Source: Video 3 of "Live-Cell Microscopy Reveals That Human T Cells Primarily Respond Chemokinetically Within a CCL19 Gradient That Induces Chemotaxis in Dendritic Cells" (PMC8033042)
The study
The authors use a live-cell "under-agar" assay to film how human monocyte-derived dendritic cells (mDCs) and T cells move in response to the CCR7 ligand chemokine CCL19, given as a gradient, at a uniform concentration, or not at all.

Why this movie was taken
It is the uniform-chemokine condition for mDCs alone. CCL19 (100 ng/mL) was mixed into the 0.5% agar before it set. Matured mDCs, stained with a fluorescent cell dye (red), were loaded into a 3 mm well cut in the agar, from which they can move under the gel. Single panel, 10x objective. The methods state one image per minute; the printed clock runs from 0 H to 6 H over 300 frames, so the exact frame interval is unsure. Scale bar 100 µm. A faint grid overlies the image. The well and its edge are not labelled in the frames.

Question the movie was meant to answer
How do mDCs move over time, in number, speed, straightness and direction, when CCL19 is present at a uniform concentration?

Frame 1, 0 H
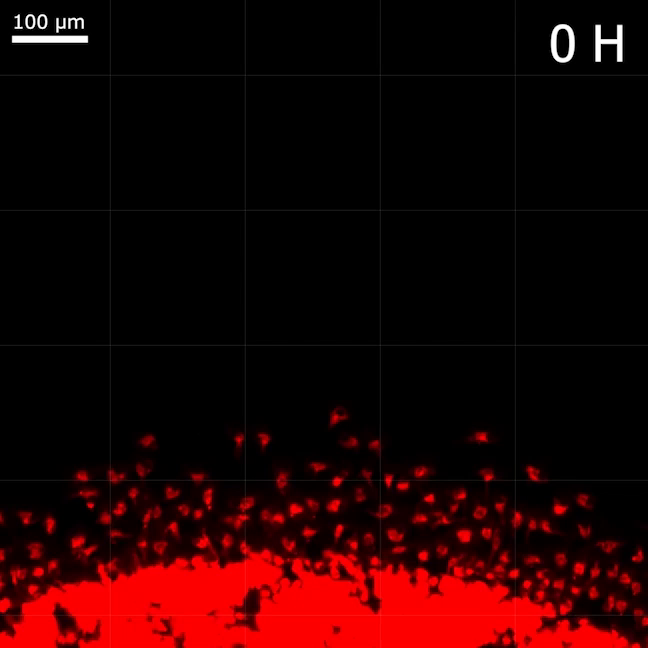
Mature dendritic cells normally carry antigen from tissue to lymph nodes, guided by CCL19 and CCL21 acting on CCR7, a Gi-coupled receptor whose signalling polarises actin and drives the cell front forward. Here the mDCs leave a well and squeeze between the agar and the dish, a confinement that in other studies favours fast, amoeboid crawling with little need for adhesion. Because CCL19 fills the gel evenly, the cells start with no imposed direction. The experiment therefore asks whether chemokine alone makes them move more (chemokinesis), and whether any outward bias appears. Such a bias could come from crowding and spreading into empty space, or from the cells themselves: mDCs that bind and internalise CCL19 through CCR7 could deplete it locally and create their own gradient.

At 0 H most mDCs are packed in a dense, curved mass, probably the well and its rim. Dispersed cells already form a fringe beyond it, thinning outward to a few leaders roughly 200 µm ahead, so the first cells probably entered under the agar before recording began. Many are compact, while others are angular or trail thin processes, suggesting polarisation. The gel farther out is empty. Speed and direction cannot be judged from one frame.

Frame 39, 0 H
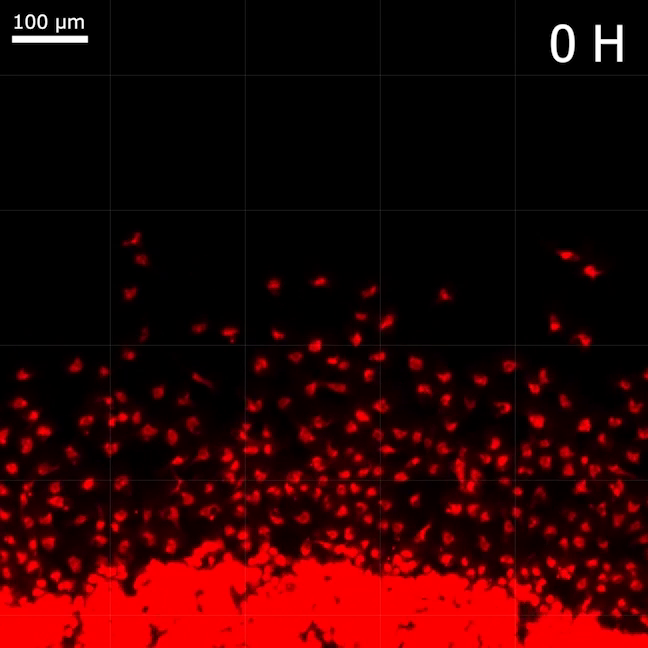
Nearly every mDC under the agar is crawling straight outward, although the CCL19 in the gel started with no gradient. Over ten-minute stretches, about 99% of followed cells gain ground away from the well, typically at about 4 µm/min, and this holds beside the packed mass as well as at the front. The dispersed population more than doubles and its bulk front advances about 165 µm. The packed mass holds nearly the same edge while its gaps shift, so cells leave individually and others from the well replace them.

Leaders cover about 190–260 µm in these 46 minutes, or 4–6 µm/min, mostly on nearly straight paths, while the early central leader veers sideways as it advances. Compact and angular bodies with short tails fit amoeboid crawling, probably driven by CCR7-polarised actin.

Leaders have open space around them, so pushing from behind explains their persistence poorly. Followers are equally well aligned, so the outward heading is not just a selection of the luckiest cells. In other work CCR7 carries CCL19 into cells for degradation and then recycles (PMC9101108), so local depletion could supply a direction here. That is a guess; persistent cells leaving a packed source would also start outward.

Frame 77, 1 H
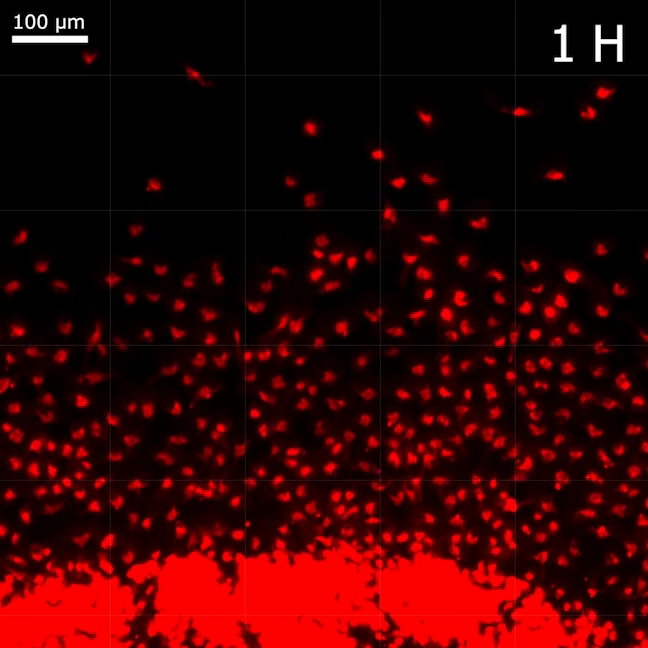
The mDCs keep moving outward almost without exception, and the wave slows only slightly. About 98% of followed cells still head away from the well, and their crawling speed stays near 4 µm/min. The bulk front gains about 120 µm on the left and 150–160 µm elsewhere, against about 165 µm before, and the dispersed population grows by more than a third. Random spreading from a source should slow once cells have turned many times; these cells have hardly turned, so either an outward bias or long-lived persistence would fit. Self-made CCL19 depletion remains a guess, since CCL19 itself is not visible.

One leader crawls almost straight out for about 200 µm. Others drift sideways by around 100 µm while still advancing, so a front can be reoriented and the outward bias, if real, is loose. Leaders still travel at about 4–6 µm/min.

Behind the front, cells stay fairly evenly spaced. The packed mass loosens on one flank, where its cells disperse or rearrange.

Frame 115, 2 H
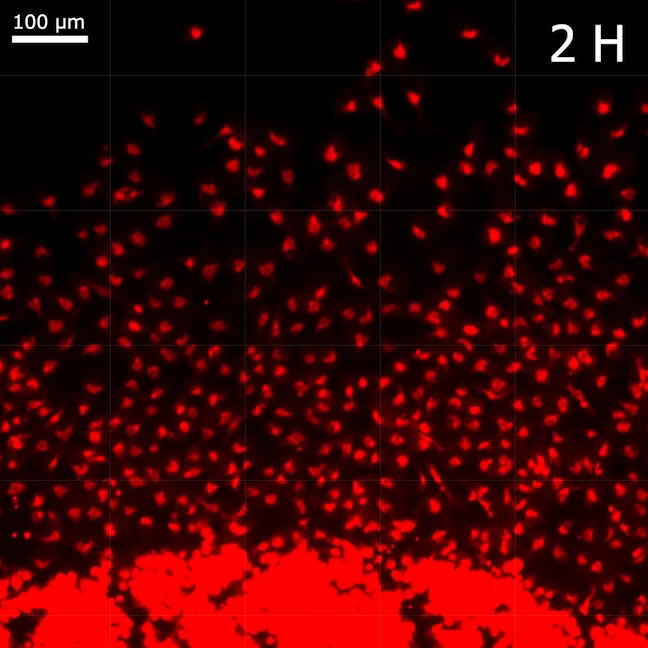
The mDCs sustain the outward wave for a third interval, but their headings begin to spread. Each cell still crawls at nearly 4 µm/min, yet its outward progress averages about 2.5 µm/min, down from 3.3 at the start, and about one stretch in twelve no longer gains ground. The front therefore gains only about 120 µm, similarly across the field, so it slows because cells turn more rather than because they tire. Several front cells with mostly open gel ahead curve sideways or loop, and a few move back, so crowding alone does not explain the turning. A directional cue that weakens, or persistence that simply runs out, could.

Cell density nearer the well stays much the same while the occupied zone lengthens, so new arrivals probably replace cells moving outward. The leaders seen at 1 H have apparently left the field, and counts now miss the farthest-travelled cells.

Most mDCs stay compact or crescent-shaped, consistent with amoeboid crawling. A few near the well are rod-like, perhaps stretched because their rears release slowly.

The packed mass keeps its edge and its loosened flank partly refills. CCL19 depletion remains possible but unseen.

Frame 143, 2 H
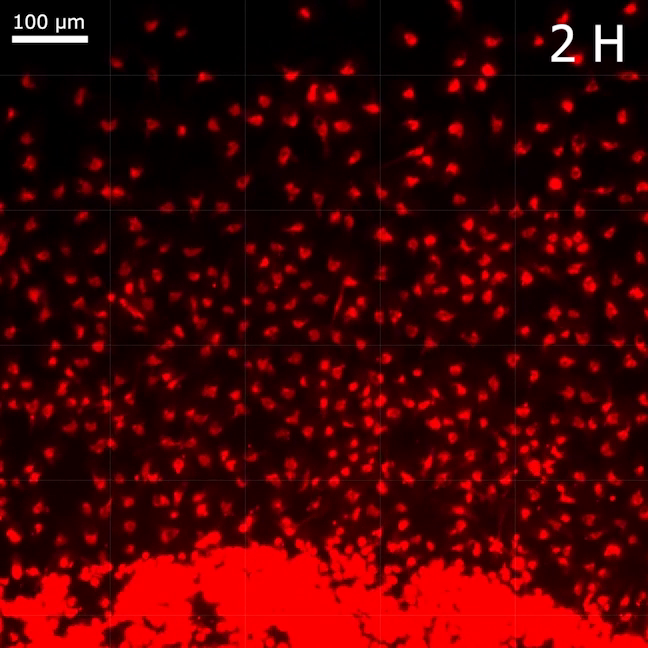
The mDCs fill the field with an outward wave that is losing alignment rather than speed. Cells still crawl at about 3.8 µm/min, but outward progress falls to about 2.2 µm/min and roughly one stretch in eight no longer gains ground. The lagging left flank gains only about 90 µm in 34 minutes, near 2.6 µm/min and well below single-cell speed, so its front cells spend part of their travel sideways or backward. Elsewhere the front has left the view, so later front positions and cell counts will underestimate the spread.

Behind the front, the steep fall in density has flattened: the outer zone fills while the band nearer the well becomes somewhat sparser. Outflow now slightly exceeds supply there. A flatter distribution by itself leaves fewer cells with an empty side to spread into, so alignment could fall even without any change in CCL19. On the right, mDCs crowd briefly and then separate, so neighbours probably do not adhere for long.

The packed mass keeps its edge while its gaps shift.

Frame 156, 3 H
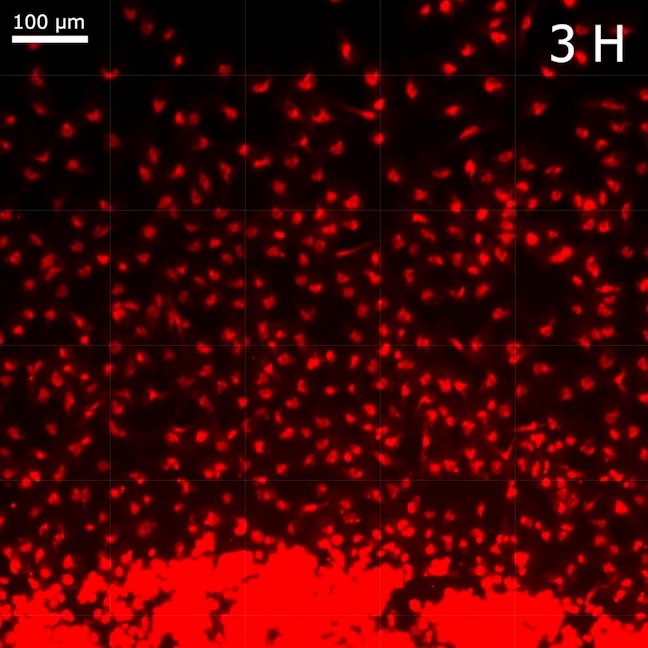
The mDCs keep moving outward on balance over roughly 15 minutes, but more of them turn aside: about 85% of stretches still gain ground and 8% clearly head back toward the well, with crawling speed hardly changed. Outward travel is now a population tendency rather than a rule.

In the outer zone on the left cells accumulate, whereas on the right a cell-poor patch about 100 µm wide opens and persists. Cells around it bunch into an arc, then a short chain. Gaps of this size are no larger than chance spacing at this density would leave, so departures without prompt refilling are enough to explain it; CCL19 need not be invoked.

One large, bright mDC moves about 45 µm sideways and 30 µm back toward the well, at about 3.4 µm/min, while most others advance. It is motile but not aligned with them.

The right part of the packed mass is split off by a widening gap, while the left fragments into small groups and rounded cells. Cell loss or shifting of clumps could both do this.

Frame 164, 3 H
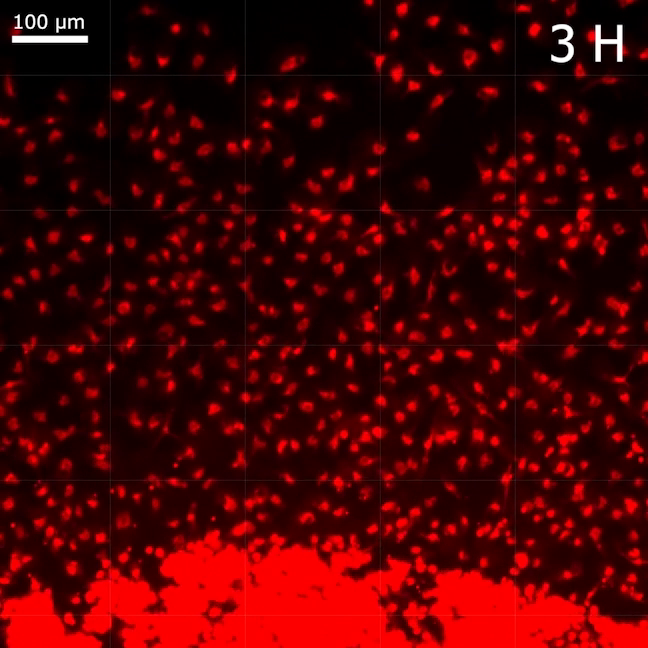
The mDCs still drift outward over about 11 minutes, but a fifth of the stretches followed no longer gain ground and about one in ten clearly heads back. Mean outward progress is about 1.6 µm/min, half its starting value, while crawling speed is almost unchanged. The field is close to a balance between supply and exit: density in most zones hardly changes although individual cells move on. Fresh arrivals still surround the packed mass.

A small minority barely moves. Roughly 7% of followed mDCs shift less than 12 µm, among them elongated cells on the right, nearer the well, while compact neighbours change places around them. They are probably held by adhesion or a rear that fails to detach, so speed varies between cells sharing the same CCL19.

The earlier cell-poor patch partly refills, while a new one, roughly 100 µm wide, opens farther out as its occupants leave ahead of followers. Such gaps fit ordinary traffic better than a lasting local loss of CCL19.

The packed mass re-closes part of its gap and groups on the left coalesce, so clumps rearrange, perhaps with resupply from the well.

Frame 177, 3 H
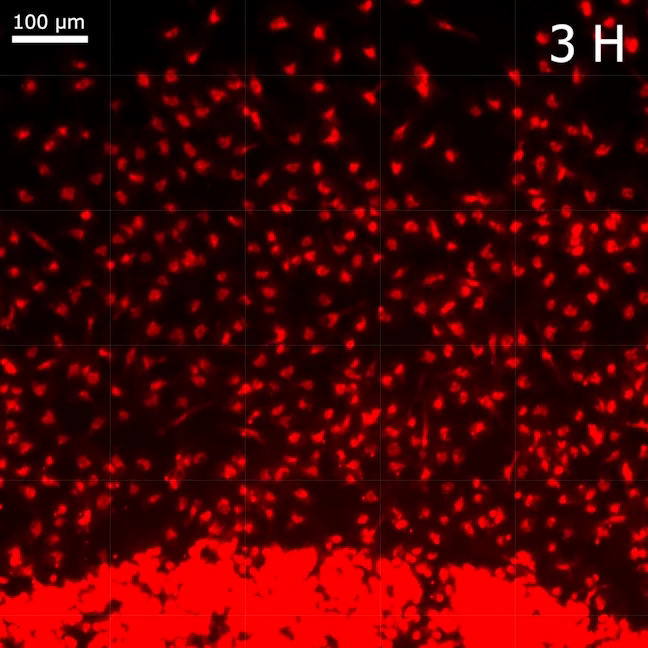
The mDCs crawl as fast as before, but supply near the well now lags and headings stay mixed. Over about 15 minutes, 79% of stretches gain ground outward, and the left side drifts out more slowly than the centre. The net number of cells passing a line just beyond the packed mass has fallen to about half that of the first hour, because fewer emerge and some now cross back. Dark spaces widen there, mainly on the centre and left, while the outer left-centre zone keeps or gains cells.

The outer cell-poor patch on the right stays open, narrowing only a little. A few mDCs cross it, but the row on its well-facing side advances slowly; sideways travel there may delay refilling.

The large, bright mDC drifts another 20 µm toward the well. Rod-like cells nearer the well lag clearly, at about 1 µm/min net against nearly 3 µm/min for the population, and one has scarcely shifted for about half an hour, probably because its rear releases slowly.

The packed mass rejoins on the left yet grows more porous inside, suggesting rearrangement with some cell loss.

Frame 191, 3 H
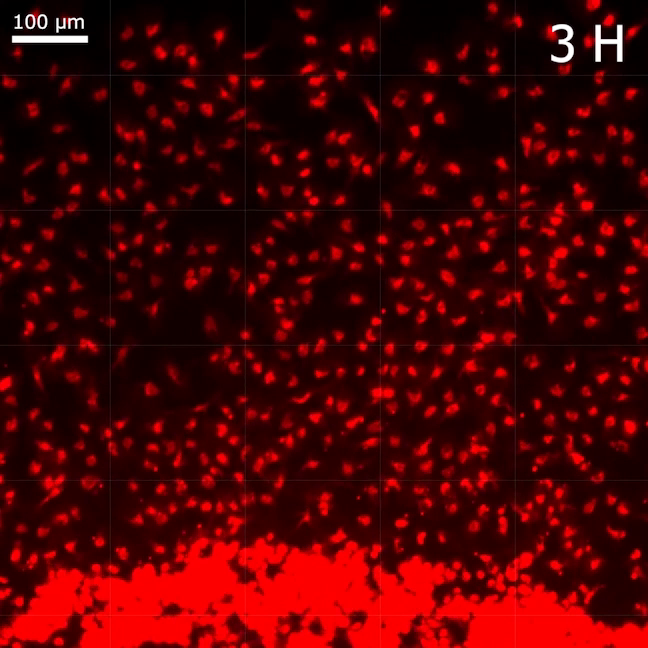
The mDCs are now a mixed-heading population with a modest outward drift. About 71% of stretches gain ground and 13% clearly head back, so outward progress averages only about 1.2 µm/min although cells still crawl at nearly 4 µm/min. The drift is weakest on the left and beside the well.

On the left, the sparse band that lay just beyond the packed mass has shifted outward by perhaps 80–100 µm in about 17 minutes, roughly single-cell speed, while new cells have filled in behind it. A gap carried along with its neighbours suits uneven release from the well better than a fixed zone of CCL19 loss. On the right near the well, cells have become somewhat sparser.

Elongated mDCs tend to lag, at about half the net speed of the population. The large, bright cell farther out drifts another 30 µm toward the well and about 20 µm sideways, so it has travelled against the stream since just before 3 H.

The packed mass recedes at its far left, with loose, rounded cells at its border, probably local shedding or rearrangement.

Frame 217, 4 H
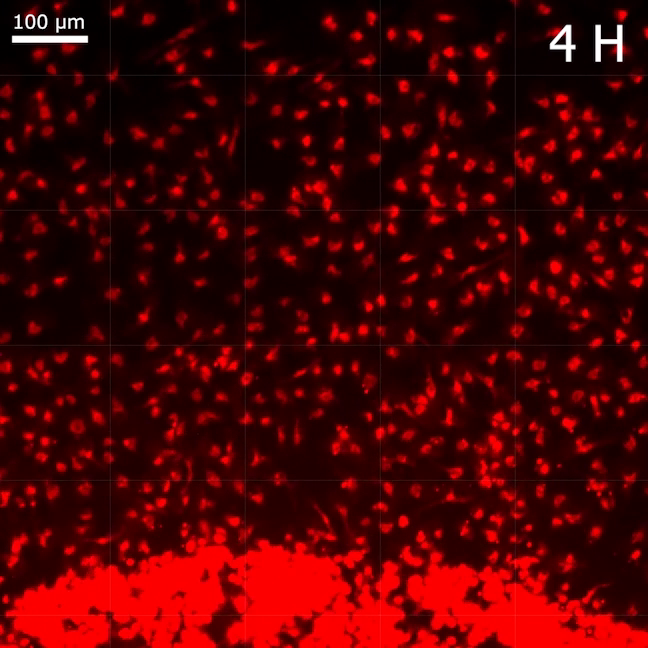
The mDCs keep a weak outward drift over about 31 minutes, with individual cells criss-crossing inside it. About three quarters of stretches gain ground and one in seven heads back; crawling speed is unchanged. Outward progress is greater far from the well, near 2 µm/min, than beside it, near 1 µm/min.

On the right, the crowded row at the edge of the outer cell-poor patch moves on, and the cells behind it are now more widely spaced. On the left, the next group of cells advances about 100 µm behind the sparse band. At about 3 µm/min, this is below single-leader speed, so travel within the group includes turning or pausing.

A rod-like mDC on the right barely shifts for roughly 10 minutes while compact neighbours move around it, probably because its rear is held by adhesion. The large, bright cell creeps a further 20 µm toward the well.

The packed mass keeps its edge, but its interior has opened from nearly 90% filled at the start to about two-thirds. Dispersed cells have not dimmed to match, so this is probably real loss or loosening rather than fading dye.

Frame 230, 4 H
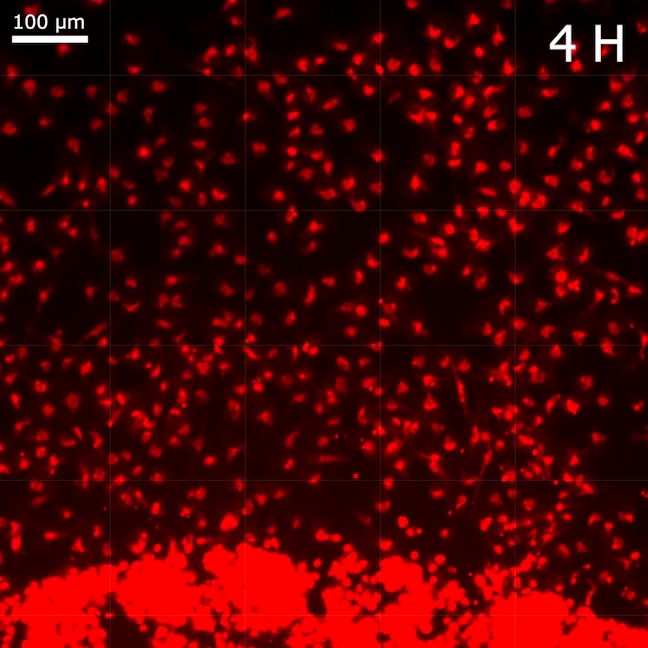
The mDCs drift outward only weakly over about 16 minutes: 72% of stretches gain ground and 16% clearly head back, averaging about 1.2 µm/min outward while cells still crawl at nearly 4 µm/min. Their motors work as before; it is the shared heading that has faded.

On the right a new cell-poor patch, roughly 100 µm across, opens mid-field within about 10 minutes and stays open. Its occupants move on while followers on its well-facing side lag. Chance spacing produces gaps of this size, so CCL19 loss need not be invoked.

Beyond the patch, the large, bright mDC shifts only about 15 µm, slightly toward the well, and compact cells bunch against it. Nearer the well, a few mDCs stretch into long rods aligned roughly outward, suggesting fronts pulling ahead of slow rears.

Supply looks weaker at the centre and far right, where space beyond the packed mass is sparser. The centre-right of that mass also breaks into looser clumps and rounded cells, and its interior is more open, consistent with gradual loss of cells as well as regrouping.

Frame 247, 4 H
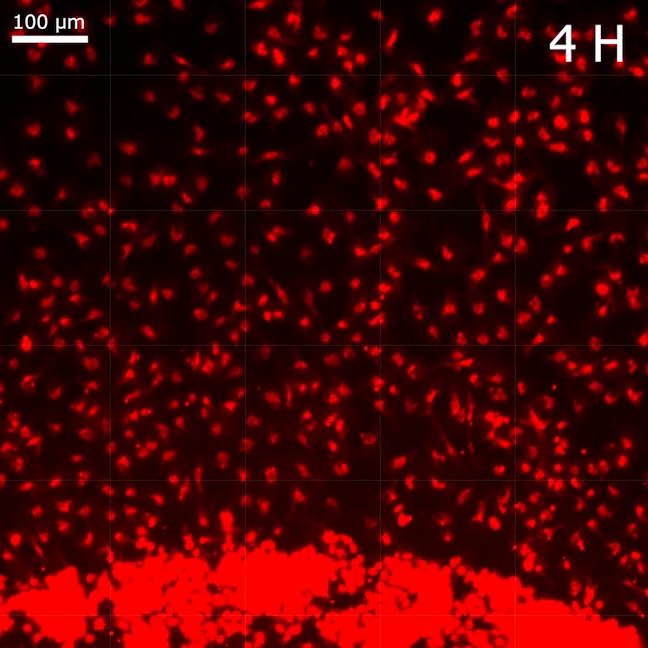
The mDCs hold their weak outward drift for about 20 minutes, with about three quarters of stretches gaining ground, and their mixed paths even out some of the unevenness. On the right, cells occupy the mid-field cell-poor patch within roughly 10 minutes, so its trailing edge was delayed, not blocked. A smaller sparse zone remains farther out, possibly the same gap carried along, which fits ordinary traffic.

The large, bright mDC drifts about 55 µm sideways and 15 µm toward the well, near 3 µm/min. It is thus motile but poorly aligned with the rest. An elongated cell barely shifts for several minutes as compact cells pass, and rods nearer the well persist, probably because their rears release slowly.

On the far right, new mDCs repopulate the zone near the well, while the centre stays thin. The centre-right of the packed mass partly coalesces again as gaps open elsewhere, so part of the break-up there was reversible. The mass as a whole is still more open than in the first hours.

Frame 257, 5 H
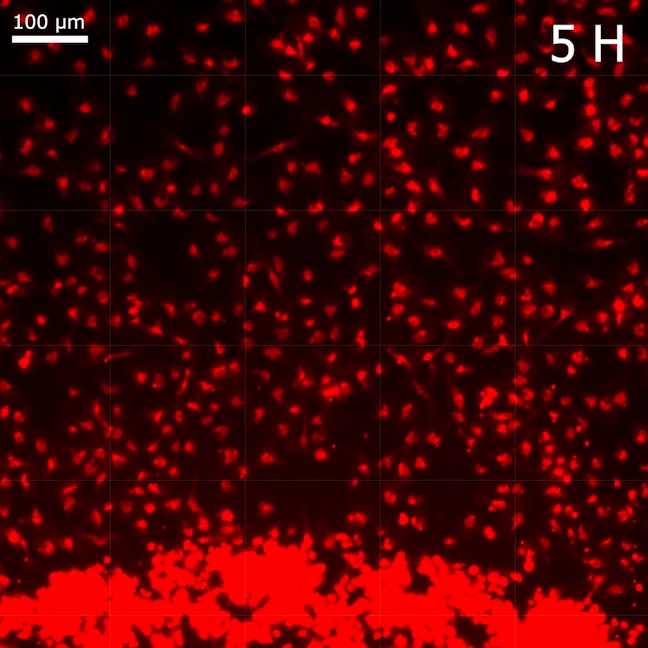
The mDCs still drift outward over roughly 12 minutes, with 73% of stretches gaining ground and 14% heading back, but fresh cells are not replacing those leaving the centre. There the sparse zone beyond the packed mass widens to about 100 µm, and a similar gap opens just right of it. Net supply past the edge of the mass is now only about a quarter of that in the first hour, although earlier gaps refilled. New cell-poor patches on the left again suit uneven traffic.

Individual mDCs still differ in heading. The large, bright cell drifts about 30 µm sideways and toward the well, near 2–3 µm/min. Elongated cells are not uniformly slow: as a group they now move almost as fast as compact ones, so a long trailing rear can be dragged along as well as held.

The packed mass loosens into separate cells left of centre while its right edge stays roughly where it was. Shedding or regrouping could explain this; full depletion is not established.

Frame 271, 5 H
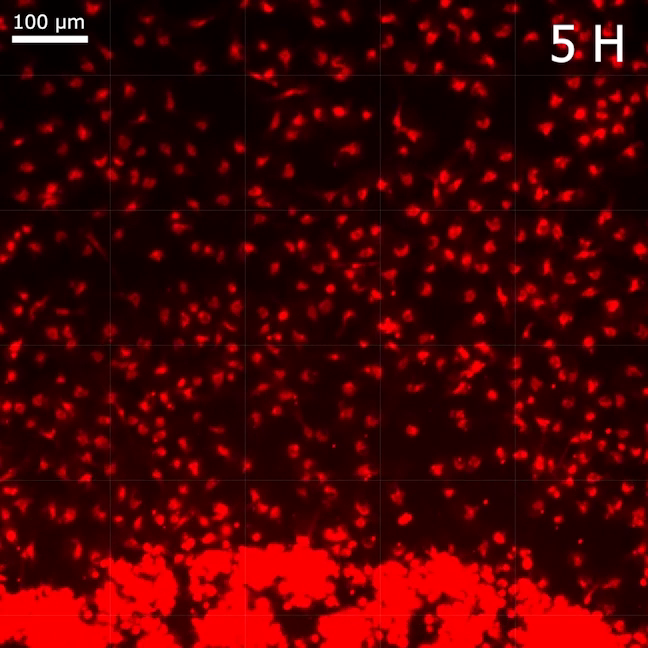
The mDCs keep a slight outward drift over roughly 17 minutes, about 1.3 µm/min on average, and the main gap moves along with them rather than growing. New cells partly refill the centre near the packed mass, while the sparse zone just right of centre now lies about 80 µm farther out. Supply instead looks weaker at the far right, where cells beyond the mass thin out. Shifting release sites would explain both; CCL19 loss remains untested.

Cells that barely move shape the traffic. Around 8% of followed mDCs shift less than 12 µm, among them the large, bright cell, which now pauses as others pass. Another bright mDC far from the well creeps only about 30 µm while a long, thin process extends outward, suggesting that its front advances against a slow rear. A tight cluster nearer the well also barely moves, perhaps through adhesion between its cells. Farther out on the right, mDCs bunch beside a newly opened gap.

The packed mass becomes more porous and its left edge recedes by about 15–20 µm, which could be cell loss or regrouping.

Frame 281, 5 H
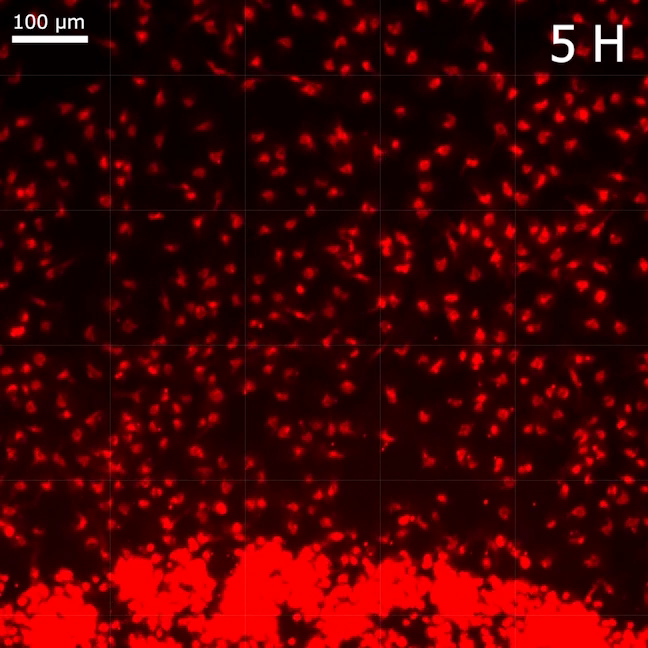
The mDCs crawl on at an unchanged pace over roughly 10 minutes, but their outward drift is down to about 1 µm/min: 71% of stretches gain ground and 18% clearly head back. Supply stays weak from right of centre to the far right, where a thinly occupied band just beyond the packed mass persists, while left of centre fresh cells still border it, again favouring uneven release.

Farther out on the right, a tight group of about ten mDCs loosens into separate cells, so crowding there did not reflect lasting adhesion. At the edge of a nearby gap, three or four cells line up in a short arc that barely advances for several minutes. They may share a path or simply be delayed.

A dozen of about 400 followed mDCs travel more than 40 µm toward the well in this short time, so reversal is now ordinary behaviour rather than an exception. Any outward cue must be weak enough to be overridden.

The packed mass breaks up at its left end, leaving loose, rounded cells, while its right edge hardly shifts. Gaps nearer its centre close, so regrouping and net loss remain hard to separate.

